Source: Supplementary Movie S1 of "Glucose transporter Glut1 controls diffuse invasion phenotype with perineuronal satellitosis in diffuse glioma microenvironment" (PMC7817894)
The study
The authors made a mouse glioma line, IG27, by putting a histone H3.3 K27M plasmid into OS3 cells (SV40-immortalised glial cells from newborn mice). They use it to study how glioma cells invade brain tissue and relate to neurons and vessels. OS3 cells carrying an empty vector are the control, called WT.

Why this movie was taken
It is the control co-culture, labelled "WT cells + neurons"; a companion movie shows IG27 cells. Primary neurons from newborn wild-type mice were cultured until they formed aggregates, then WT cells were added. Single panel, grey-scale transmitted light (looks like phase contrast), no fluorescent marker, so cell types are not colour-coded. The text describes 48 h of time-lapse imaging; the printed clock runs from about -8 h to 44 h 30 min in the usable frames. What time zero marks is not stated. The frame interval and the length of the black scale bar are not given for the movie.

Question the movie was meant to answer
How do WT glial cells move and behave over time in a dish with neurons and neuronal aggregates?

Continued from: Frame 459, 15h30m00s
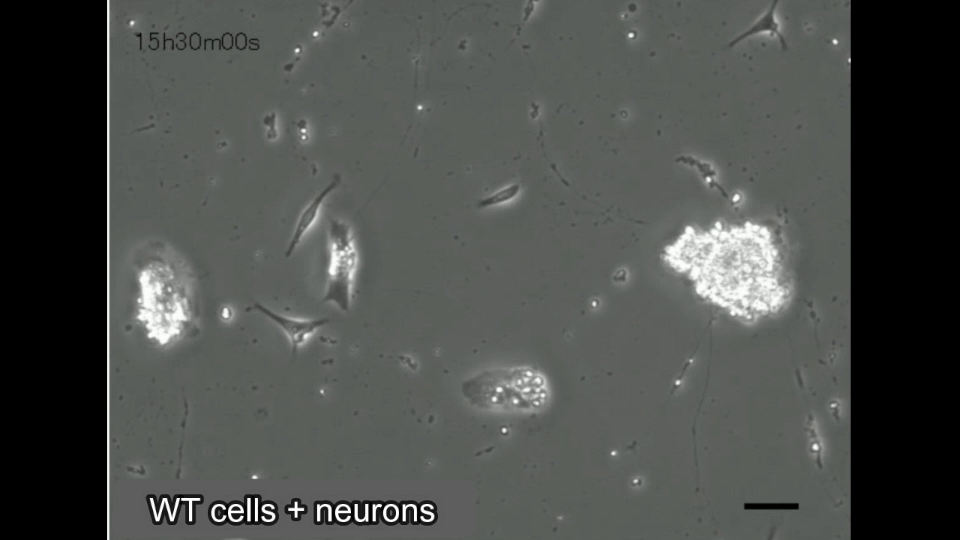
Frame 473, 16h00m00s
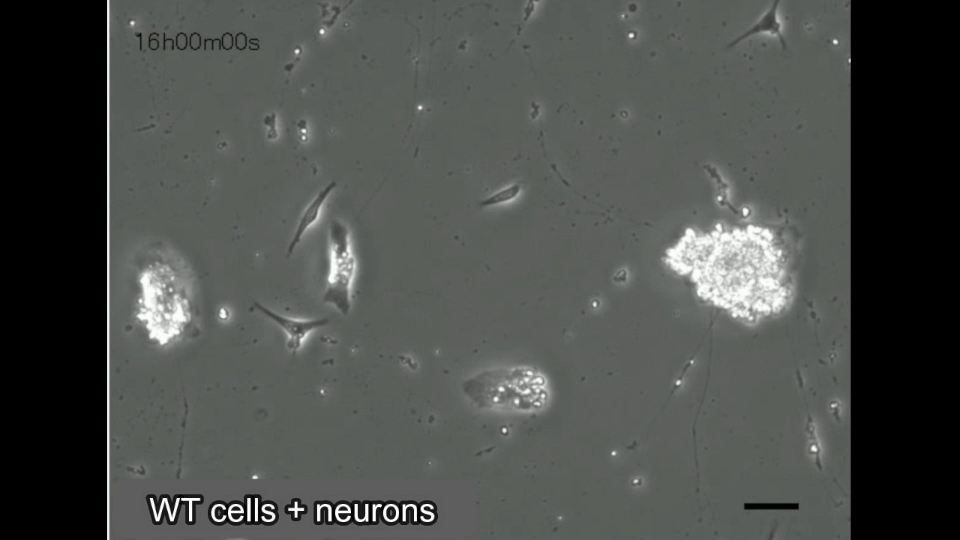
The retracted remnant of the long neurite is still being drawn into the large aggregate. Its bunched mass swings upright and its two bright bodies move closer to the somata together, so they are probably fixed to one collapsing process rather than migrating independently. The upper right somata shift outward and the notch smooths further, while a thin margin shows more clearly at that shoulder. Renewed spreading of the adherent base could be carrying the cells, with cohesion rounding the flank. The opposite tip hardly moves, so this looks like local rearrangement, not hauling of the whole aggregate. The two bodies on the lower-left neurite also stay nearly still, as expected if its base is barely pulling.

The small upper cluster narrows and lengthens slightly at its lower end, keeping its elongated polarity. The neighbouring rod-shaped cell loses its blunt upper end, drawing it into a thinner, shorter tip, so its advance that way has at least paused. The middle cluster and three-armed cell barely change, and no isolated cell joins the large aggregate.

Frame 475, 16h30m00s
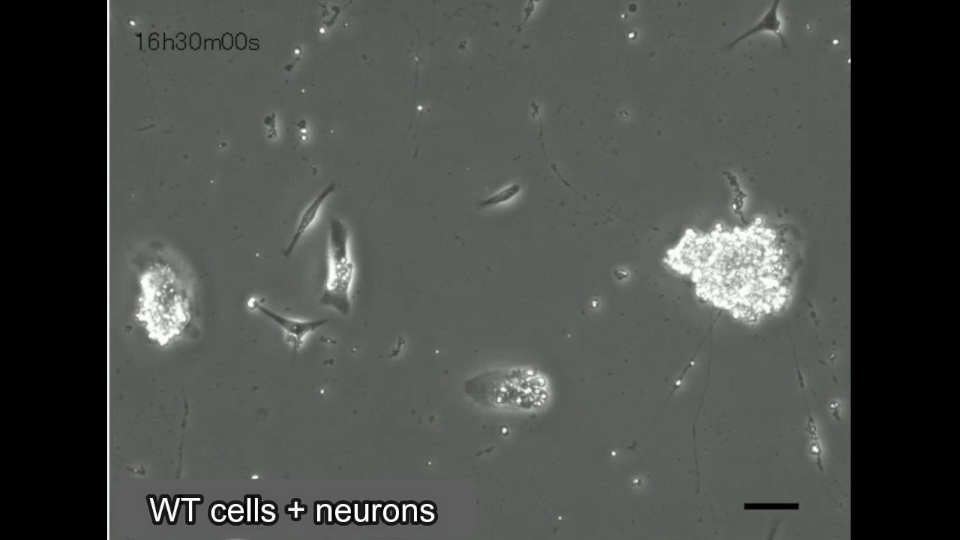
The three-armed cell has a bright body at the tip of its upper arm again. At 16h00m the body lay off the tip toward the left cluster, and that spot is now empty. It therefore probably hung on a fine tether and was reeled in; passive drift and sticking remain possible, since a loose fragment nearby also turns. The cell's lower arm draws in its swollen end.

The neighbouring rod-shaped cell seems to be switching direction: its upper tip shortens slightly while its thin lower tip broadens into a blunt foot. This suggests protrusion is shifting to its former rear.

The retracted neurite remnant swings farther over the large aggregate, bringing one bright body onto the somata's edge, so resorption continues while the aggregate barely moves. The process beyond the two lower-left bodies is no longer visible, but other fine neurites also fade, so a focus shift could explain this. No isolated cell joins the large aggregate.

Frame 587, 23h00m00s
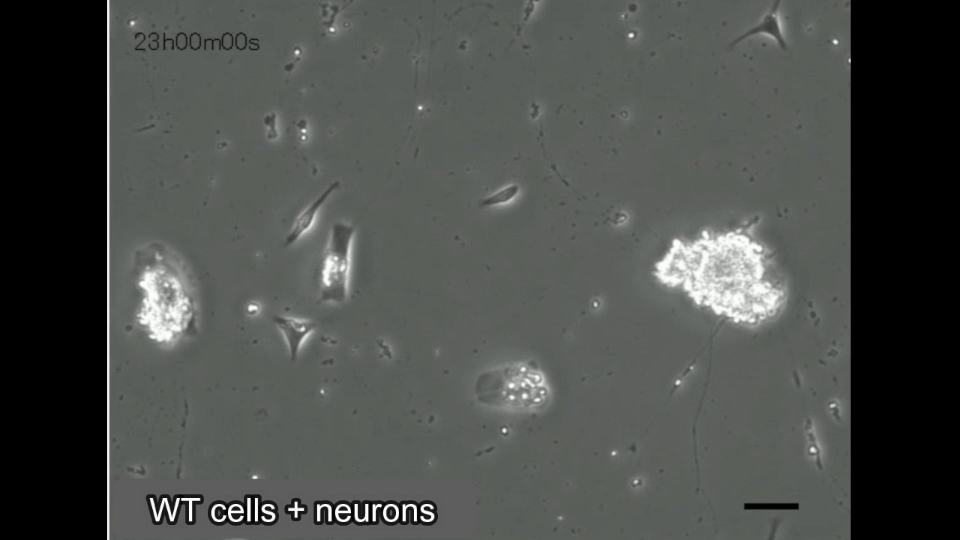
The large aggregate settles back, spreading along one axis and narrowing across it: its upper edge sinks after about 18h, its left tip advances in stages and its lower right lobe stays out, while the somata between draw in and reopen the notch. A thin margin on the right flank, still visible at 20h30m, mostly withdraws by 23h. Uneven contraction around the lobe's anchorage would explain this. The neurite remnant folds onto the somata by 17h30m, then flips to the right by 22h, so it is attached only at its base.

The three-armed cell lengthens its lower arm and, from about 20h, pulls its upper arm away from the terminal body, which stays behind, probably stuck to the dish. A granular clump rides on this cell, out along its right arm by 20h30m and back to its upper-left side by 22h30m, probably held on its moving surface; cultured astrocytes also drag cell corpses with their processes (PMC3312890). The small upper cluster spreads a forked upper end around 18h30m to 20h30m, then contracts into a bar. The rod-shaped cell extends its upper tip and withdraws its lower foot, so its reversal failed.

The process beyond the lower-left bodies is visible again; its earlier loss was probably focus. No isolated cell joins the large aggregate.

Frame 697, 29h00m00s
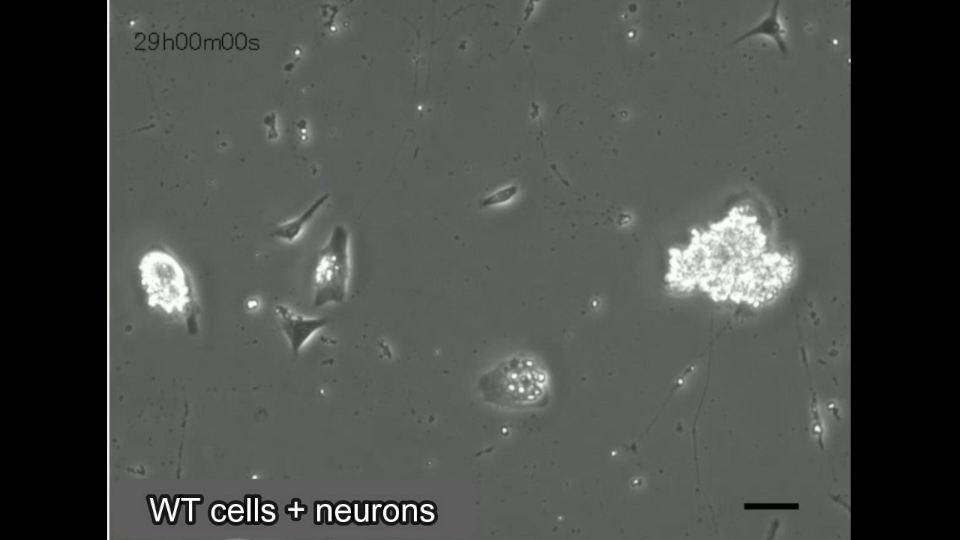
The large aggregate is being hauled again, this time toward its upper shoulder. An adherent sheet grows there from about 24h, engulfing the site of the neurite remnant by about 26h30m, and the somata climb after it until the mass is triangular. The opposite edge lifts, exposing a thin, dark foot around the neurite bases by 26h to 28h. Somata following fresh lamella while adhesive material trails behind again supports traction from the base. The two lower-left bodies move only slightly, much less than the somata, so they are not rigidly towed here; slack or dish attachment may be absorbing the pull.

The left cluster shows a similar switch: its upper rim withdraws, the granular cells compact into a smooth oval, and a dark foot extends from its lower end.

The rod-shaped cell extends its lower end from about 26h, and by 29h its body has followed while the upper tip shortens. It has now reversed, though its earlier attempt failed. The small upper cluster tapers at its upper end, and the three-armed cell broadens. No isolated cell joins the large aggregate.

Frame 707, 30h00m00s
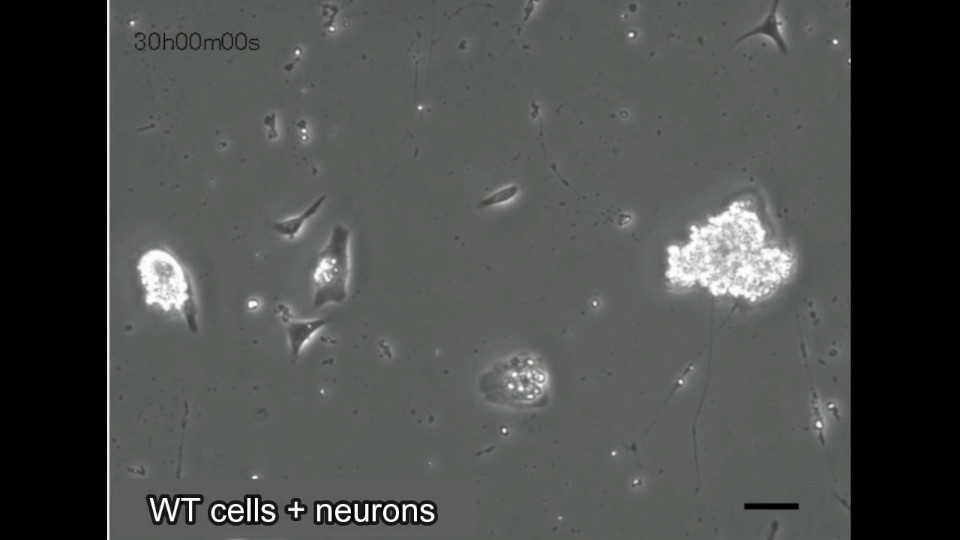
The large aggregate's trailing side is now letting go of the dish while its front holds. The dark, fringed foot at the neurite bases persists to 29h30m, then by 30h it is reduced to a thin strand continuous with the lower-left neurite. The somata above creep up slightly, and the lamella around the upper shoulder stays spread. Myosin-driven release of rear adhesions would do this, leaving the neurite as the remaining link. The two bodies on that neurite stay put, so they are probably held to the dish, or the neurite had slack to give.

The three-armed cell narrows and withdraws its upper-left margin from the granular material beside it, which stays behind, again suggesting weak attachment between them. The rod-shaped cell's lower end splits into two short points as its upper tip draws in slightly, so it is probing there rather than advancing steadily. The small upper cluster gathers its granules more tightly. No isolated cell joins the large aggregate.

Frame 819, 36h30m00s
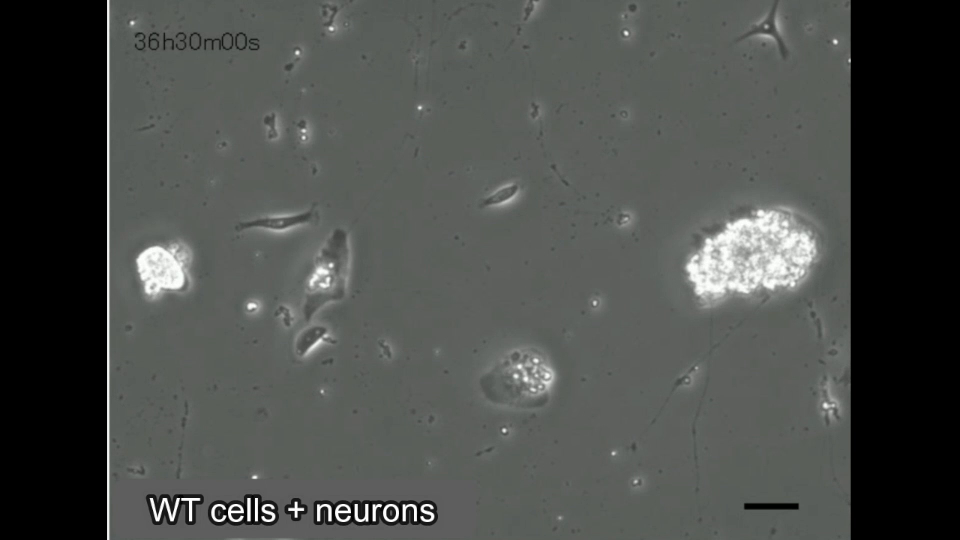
The large aggregate's adherent base changes heading again. The lamella that drew the somata into an upper peak pulls in from about 31h to 33h, and the peak sinks. A smooth thin margin then fills out along the right shoulder, and the somata drift toward it, mainly after 33h, into a tilted oval. Dark, ragged points uncovered on the opposite upper edge are probably rear adhesions, again fitting traction from the base. The lower-left neurite's attachment swings with the mass while its two bodies barely move; one turns less refractile, perhaps a cell flattening. Strands below the right shoulder shift the same way and are probably towed.

The left cluster withdraws its dark foot between 33h and 35h30m, compacts and spreads a small lobe on its inner side.

The rod-shaped cell, probing earlier, commits to its lower end: it stretches long and its body follows toward the left cluster, without arriving. The three-armed cell pulls in its arms and becomes compact; contraction, stress or pre-division rounding could explain this. The small upper cluster extends its lower end toward it. No isolated cell joins the large aggregate.

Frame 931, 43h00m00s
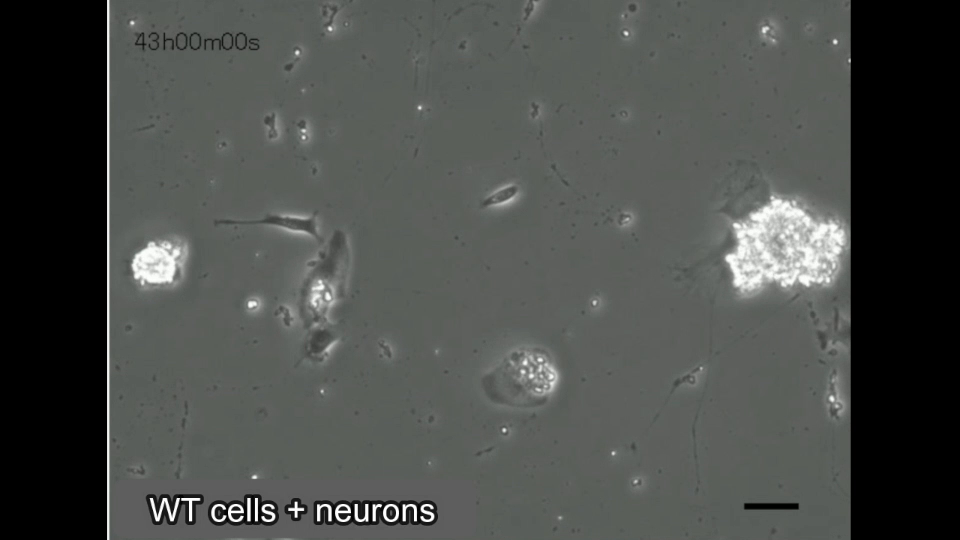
The large aggregate's base now seems pulled between adherent cells spreading one way and somata moving the other. The somata shift steadily right over their former smooth margin, while the dark points left on the opposite side grow into a broad lamella and a fringed sheet, clearest from 42h. I called those points rear adhesions; active outward spreading makes that incomplete, and somata moving away from fresh lamellae weakens the idea that they always follow them. Several base cells pulling independently would fit, perhaps glia.

The stellate cell beyond the aggregate is still spread at 36h30m, rounds into a bright ball by 37h00m and breaks into a granular remnant by 38h. It neither respreads nor yields daughters by 43h, so it probably died.

The three-armed cell flattens and sends out short points late, arguing against pre-division rounding, and meets the small upper cluster's lower end. The rod-shaped cell lengthens toward the left cluster while its other end touches the small upper cluster, but its body slides back, so it had not committed. A dark, branched cell comes in from the edge of the field by about 41h, among the strands below the large aggregate and still apart from it.

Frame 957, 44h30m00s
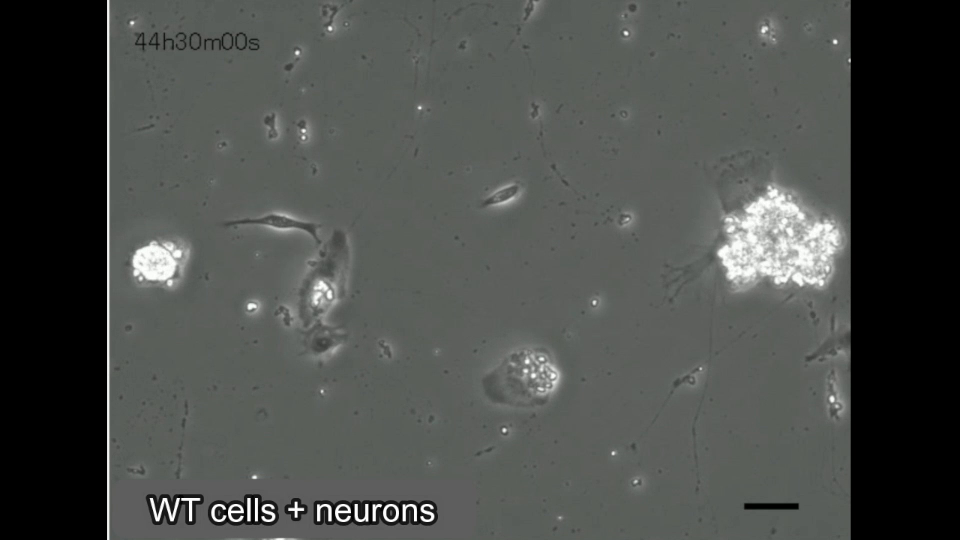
The large aggregate's somata have reversed and now edge back toward the adherent sheets on their left. The upper sheet broadens into a squared lamella while the lower one narrows from a hazy fringe into a darker, branched fan. Myosin contraction pulling on those spread, anchored margins would explain this. I took the earlier opposite motion as weakening the lamella-traction idea; this suggests a delay between spreading and hauling, or shifting balance between base cells. The lower-left bodies stay put, so they remain uncoupled from this small shift.

The rod-shaped cell's body slides back toward its middle as its left tip shortens slightly, leaving it bipolar and still touching the small upper cluster. The three-armed cell withdraws its lower tail and spreads points on the opposite side. The dark branched cell below the aggregate exchanges its branches for one main arm that reaches inward beneath the aggregate without touching it.

Through this final frame, no isolated cell has visibly joined the large aggregate: putative glia here mostly remodel or shuttle locally, though without markers their identity is unproven.

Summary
Neurons cohere in thick aggregates, and adherent cells beneath them, probably glia, seem to pull them over the dish through actin protrusion and myosin contraction. The large aggregate drew in its lower lobe by -4h, then was displaced and reshaped repeatedly: sheets spread from its base from about -1h30m, on its right shoulder by 9h30m and at its upper shoulder from about 24h, each followed by the somata. From 36h30m to 43h the somata instead moved away from fresh lamellae, then edged back slightly by 44h30m, so several base cells may pull independently. Its long neurite abruptly went slack at 6h30m, had a free end by 10h and collapsed by 15h30m, while lower neurites persisted, one thinned to a thread. The left cluster contracted into a small, rounded mass at its upper end. The small upper cluster, which the authors track as a single WT cell, spread, repolarised and moved down to meet the three-armed cell by 43h. Other isolated cells mostly extended and withdrew arms with little lasting travel. The stellate cell rounded up at 37h, fragmented and probably died.

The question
The movie answers this largely, taken with the authors' tracking movie, which follows four cells of this field as WT: the small upper cluster and the crescent-shaped, rod-shaped and three-armed cells. They remodel constantly but show no sustained migration toward neurons, and none visibly joins the large aggregate. Between -8h and 44h30m the small upper cluster travels about two scale-bar lengths, away from the large aggregate and against other isolated cells; the crescent-shaped cell moves about a third of one, and the rod-shaped cell reverses repeatedly and ends near where it began. In the same tracking movie, the IG27 tracks I could measure are all longer than the measured WT tracks, mostly about three times or more the longest of them, although their clock covers fewer hours. This supports slower WT movement if magnification is equal, but few cells and one field per condition give no firm rate. Without a stain, carried-over glia cannot be excluded, and some WT cells may already lie under the aggregates.

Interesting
First, the large aggregate ends about two scale-bar lengths from its start, usually moving after a lamella spreads from its base (5h30m, 9h30m, 29h). Basal glia may haul neurons; confidence is low to moderate, because growth cones could also spread, and in other neuron-astrocyte cultures contraction was mainly neuron-driven and fell as astrocytes increased (PMC8129100). Glial and neuronal labels, traction-force imaging and myosin inhibition would test it.

Second, the middle and small upper clusters come to look like flat, crawling cells bearing bright granules (23h, 44h30m), and a clump rides over the three-armed cell (20h30m to 22h30m). They may be glia collecting dying neurons: cultured astrocytes gather and engulf whole dead cells and store rather than degrade them (PMC3312890). Confidence is low to moderate, since debris could sit on top or the granules could be vacuoles. Labelled neurons, a pH-sensitive engulfment dye and confocal sections would distinguish these.

Third, I noticed no clear division among the followed cells, although SV40-immortalised cells are expected to proliferate, and a companion movie is labelled as IG27 cells proliferating around neurons. WT cells may be arrested by the neuronal medium, or some may be primary glia. Confidence is low, with few cells followed; nuclear-labelled WT cells with EdU, with and without neurons, would tell.

